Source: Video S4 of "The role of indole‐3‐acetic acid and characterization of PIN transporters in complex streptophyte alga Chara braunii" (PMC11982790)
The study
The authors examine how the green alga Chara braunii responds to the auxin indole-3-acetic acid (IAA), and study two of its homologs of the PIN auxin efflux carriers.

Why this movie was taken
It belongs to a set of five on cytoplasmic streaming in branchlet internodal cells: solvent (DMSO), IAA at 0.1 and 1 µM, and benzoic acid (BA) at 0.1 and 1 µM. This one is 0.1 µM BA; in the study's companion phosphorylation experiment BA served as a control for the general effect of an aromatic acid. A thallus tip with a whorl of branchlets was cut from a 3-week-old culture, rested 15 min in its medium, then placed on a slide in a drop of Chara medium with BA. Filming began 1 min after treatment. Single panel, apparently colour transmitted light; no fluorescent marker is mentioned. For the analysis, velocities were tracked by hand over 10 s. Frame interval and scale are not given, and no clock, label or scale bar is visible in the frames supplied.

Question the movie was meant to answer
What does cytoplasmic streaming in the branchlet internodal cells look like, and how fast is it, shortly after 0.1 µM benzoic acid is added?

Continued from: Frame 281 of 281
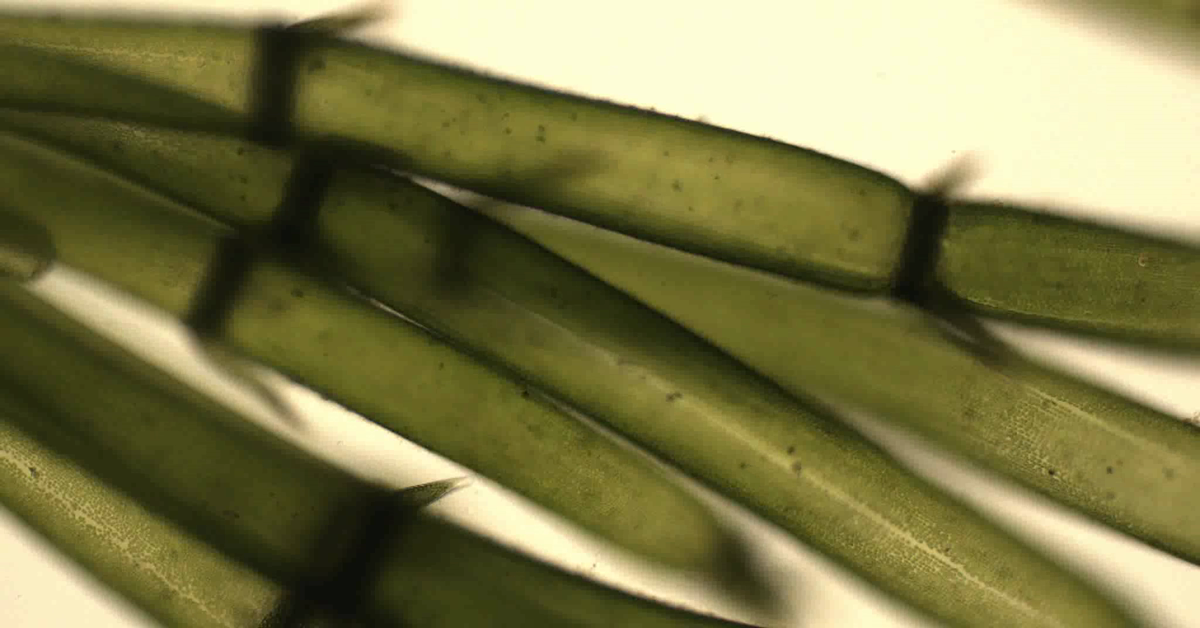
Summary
Each *Chara* branchlet internode circulates its endoplasm in a belt around the vacuole. In characean cells, myosin XI drives this along polarised actin beneath stationary chloroplast rows (PMC4590424). The unlabelled movie shows only inclusions being carried, so the motor is inferred.

Filming began about 1 min after benzoic acid; later times are frame numbers only. Streaming is detectable from the first frames and clear by 24 in four internodes, with both arms of the belt visible in the uppermost branchlet. Its streams stay nearly balanced throughout. Bodies there round the tip-side end wall (95–130 and 175–204) and cross the cell at the basal end (145–204), so the belt turns at both ends, although no tracer is followed through a full lap. Flow continues to 281 without visible arrest, reversal of a stream or progressive slowing.

Bodies in the flanks move at full stream pace and fine granules go no faster. Slow bodies lie near neutral zones. Several that seemed fixed later joined a stream, so they were not anchored.

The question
The movie answers partly. It clearly shows sustained, smooth rotational streaming: opposite streams flank a neutral zone, and inclusions move while nodes and walls stay fixed (frames 24, 84, 130, 164).

Speed is available only in relative terms. Flank bodies cover about 1.1–1.4% of the cell's width per frame in the uppermost branchlet and about 1.6–1.8% in the internode with the neutral line and the one behind it. If the movie spans about 10 s, the tracking window, that is roughly 0.3–0.5 widths per second, but this duration is a guess. Streaming in *C. braunii* is reported at about 70 µm/s (PMC8872768), which this movie cannot confirm without a scale.

In the companion clips (DMSO, 1 µM benzoic acid, both IAA doses), the faster streams move by overlapping amounts per frame, so no gross effect of benzoic acid is seen. That comparison assumes the same magnification and frame rate and rests on one clip per condition. It cannot exclude a modest change.

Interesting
1. Some mid-cell bodies in the uppermost branchlet stand nearly still for the first 50–85 frames, then speed up tipward as they shift toward that flank, and a body near the base of the shorter branchlet drifts baseward, stalls and returns tipward. Inclusions may therefore cross neutral zones and exchange between streams. A weak crosswise circulation is predicted for helical bands (PMC4590424), but that concerns vacuolar flow; cytoplasmic crossing or a change of depth could also do this. The motion is well supported, the cause is not. Particle velocimetry at several focal depths would test it.

2. A side-wall body in the shorter branchlet and a granule in the fourth internode stay exactly in place from frame 1 to 281, while other bodies turn over. They could be wall-attached or held in the cortex, marking material outside the stream. Persistence is fairly certain, location is not. Optical sectioning and gentle centrifugation could separate these possibilities.

3. The close pair beside the neutral line began nearly half a cell's width apart, and the faster body caught the slower one by about frame 250. At least this pair is probably a meeting in shared flow, not a physical link. High-speed tracking would show whether other pairs (frames 95, 130, 214) also separate in shear.

